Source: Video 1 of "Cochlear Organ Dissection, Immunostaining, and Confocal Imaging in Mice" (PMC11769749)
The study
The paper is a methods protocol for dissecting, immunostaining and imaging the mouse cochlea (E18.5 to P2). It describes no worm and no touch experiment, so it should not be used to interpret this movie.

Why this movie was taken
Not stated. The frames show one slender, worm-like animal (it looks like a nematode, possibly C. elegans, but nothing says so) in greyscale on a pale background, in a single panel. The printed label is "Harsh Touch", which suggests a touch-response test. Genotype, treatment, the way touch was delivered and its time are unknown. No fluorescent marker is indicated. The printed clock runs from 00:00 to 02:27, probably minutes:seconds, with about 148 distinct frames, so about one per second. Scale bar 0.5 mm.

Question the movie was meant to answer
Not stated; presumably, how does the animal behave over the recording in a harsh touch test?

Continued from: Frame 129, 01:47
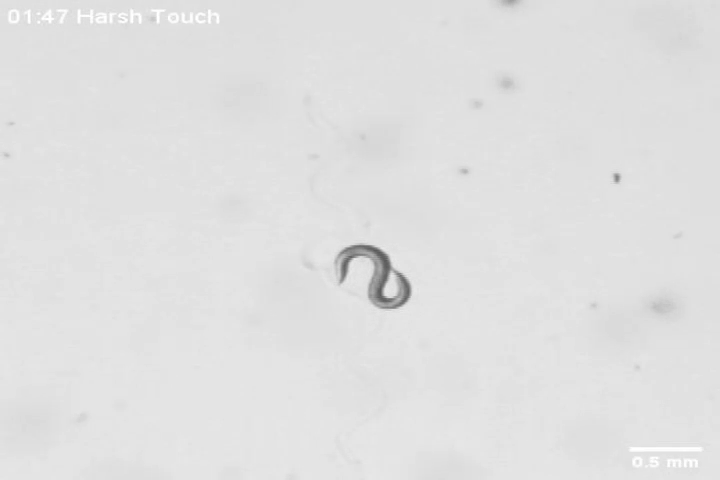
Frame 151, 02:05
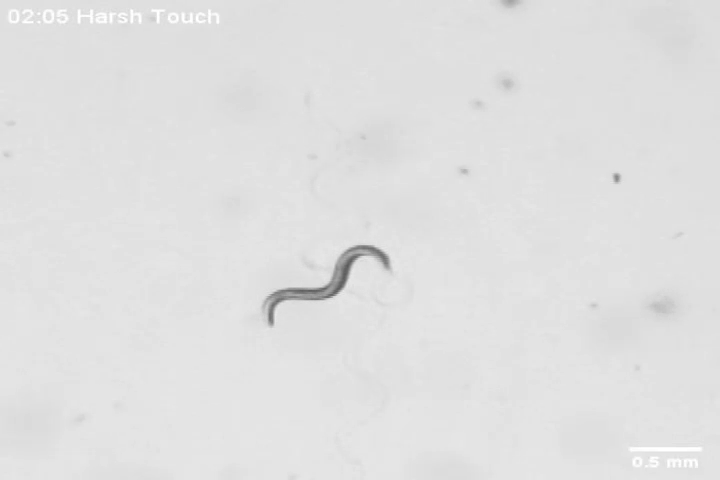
The worm is now in a sustained forward run, so the change of direction around 01:43 was a real switch of motor state and not just a pause in backing. Bends again start at the leading end: it swings one way by 01:56 and the other way by 02:05. The arch that lay in its front part at 01:47 stays nearly fixed on the substrate while the body slides through it to the rear, and the tail slips out of its loop, leaving a faint curved track.

The leading end covers about 0.6-0.7 mm in 18 s, slowing from about 0.045 to 0.03 mm/s, close to the pre-touch pace. In *C. elegans*, this would fit AVB and B-type motor neurons back in control, with arousal fading. The run enters fresh ground well off the original heading, so backing plus the turn has redirected the worm, as an escape should.

The leading end looks finely tapered around 01:56 but blunter by 02:05, so the earlier use of taper to identify the tail now looks weak.

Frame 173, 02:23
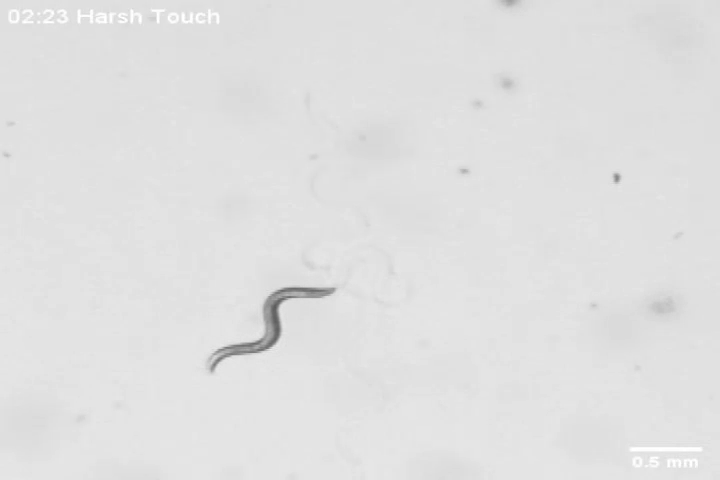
The worm has settled into steady forward crawling, now more than 35 s after the switch at about 01:43, so its locomotor output looks much as it did before touch. Its leading end swings one way by 02:14 and curls back by 02:23, roughly one undulation. The bend behind that end at 02:05 stays almost fixed on the substrate while the body slides through it, and the tail follows the same path. The worm travels about 0.6 mm in 18 s, close to the pre-touch pace, without reversing.

The slowing seen at 02:05 has levelled off, which suggests that touch-related arousal has largely faded. In *C. elegans*, this would fit AVB and B-type motor neurons holding control, with little AVA activity. The intact wave along the whole body argues against lasting muscle or nerve damage.

From 02:14 the leading end shows a pale stretch about 0.2 mm long, as a pharynx in front of a darker gut might. Its fine taper would also suit a tail, however, so head identity stays provisional.

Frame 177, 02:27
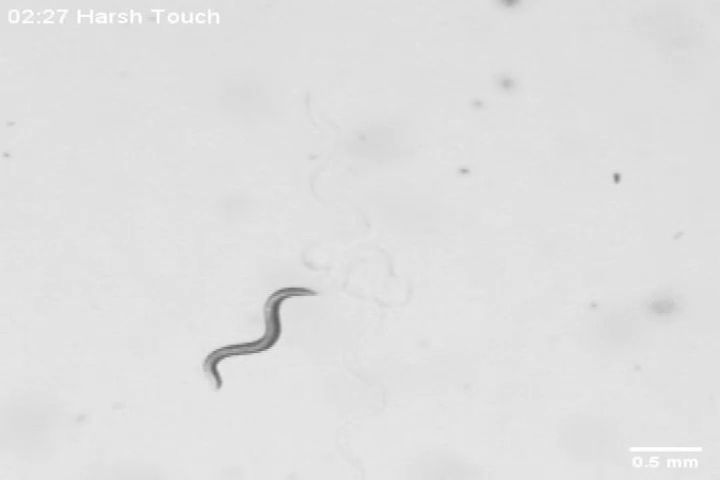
The worm ends the recording still crawling forward, with no late return to backing. Its leading and trailing ends each advance about 0.13 mm along the body in 4 s, or about 0.03 mm/s, matching the pre-touch pace. The leading end completes its curl and straightens beyond it. The body slides through this new bend, while the two older bends stay almost fixed on the substrate. In *C. elegans*, this fits head-started waves relayed by B-type motor neurons under AVB.

The pale stretch suggested at 02:23 as a pharynx now looks doubtful: the tip darkens as it moves on, and the paleness stays along the outside of the bend, so it is probably optical. The trailing end looks more finely pointed here, but both ends taper similarly over the recording, so this hardly helps to identify the head.

Overall, touch was probably followed by a reversible switch: backing for about 50 s, then a redirected forward run. The tool most likely moved the body at 00:49-00:50, so contact is likely, but its force is unknown. Without a control worm, neither touch causation nor an abnormal circuit is proven.

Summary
The worm crawls by passing alternating body-wall muscle bends along its length; reversing the wave reverses travel. In *C. elegans*, AVB and B-type motor neurons drive forward crawling, and AVA and A-type neurons drive backing.

From 00:00 it crawls slowly at about 0.03 mm/s, apparently head-first. It begins to slow around 00:35 and has almost stopped by 00:41, before the tool lies across mid-body. As the tool hovers over or rests on mid-body (00:42-00:48), only the head drifts slowly sideways. At 00:49 the tool most likely drags the worm forward, pushing it slightly off its track, and at 00:50 the worm returns to that track; these shifts are the best evidence of contact. Its own backing emerges around 00:50-00:51 and is clear by 00:52 with the tool gone. Bends starting at the tail carry it backward at about 0.05 mm/s, falling to about 0.035; by 01:10 one is almost a hairpin and redirects the retreat. Backing stalls around 01:37-01:41 and travel switches direction by 01:43. Forward crawling then settles to about its original pace on a new heading by 02:27. Head identity remains provisional: both ends taper similarly, but the presumed head swung alone during the pause, and when trailing it strayed from the body's path more than the other end did.

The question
The movie answers the question partly. The behavioural sequence is clear: slow crawling, a pause that begins before mid-body contact, a change of direction at about 00:50, about 50 s of travel in that direction, then a switch back and redirected crawling. The key frames are 00:35-00:41 (slowing), 00:42-00:48 (tool over the worm, no escape), 00:49-00:50 (worm moves with the tool), 00:51-00:52 (backing as the tool leaves), 01:10-01:28 (sustained backing) and 01:43-02:27 (switch back).

The timing favours a touch-evoked escape, but the tool hides the contact site, so force and exact onset are unknown. One worm of unknown genotype, without an untouched control, cannot show causation or whether the response is normal. If the ends are misassigned, backing and forward travel swap.

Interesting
1. Backing lasts about 50 s, whereas a whole gentle-touch escape in *C. elegans* takes about 10 s (PMC3614513). AVA may stay active too long, as when FLP-18 signalling is lost (PMC5965667), or the forward circuit may recover slowly. I am confident of the duration, but only moderately that it is backing. High magnification to find the pharynx, then AVA and AVB calcium imaging in touched and untouched worms, would test this.

2. The worm slows and stops before the tool lies on its body, then stays still beneath it for several seconds. The pause may be spontaneous or set off by vibration as the tool approaches, and light contact may prolong it before stronger contact triggers escape. I am fairly sure of the order but unsure of the cause. Sham approaches without contact, and a force-measuring probe with PVD and gentle-touch-neuron imaging in wild-type, *mec-4* and *mec-10* worms, could separate these.

3. The tail curls onto mid-body about 3 s before backing stalls. Self-contact might block travel or excite posterior touch neurons that favour forward crawling. Confidence is low, since this happened once and backing continued for a few seconds after the tail arrived. Many reversals could be scored for self-contact, and posterior touch neurons silenced.

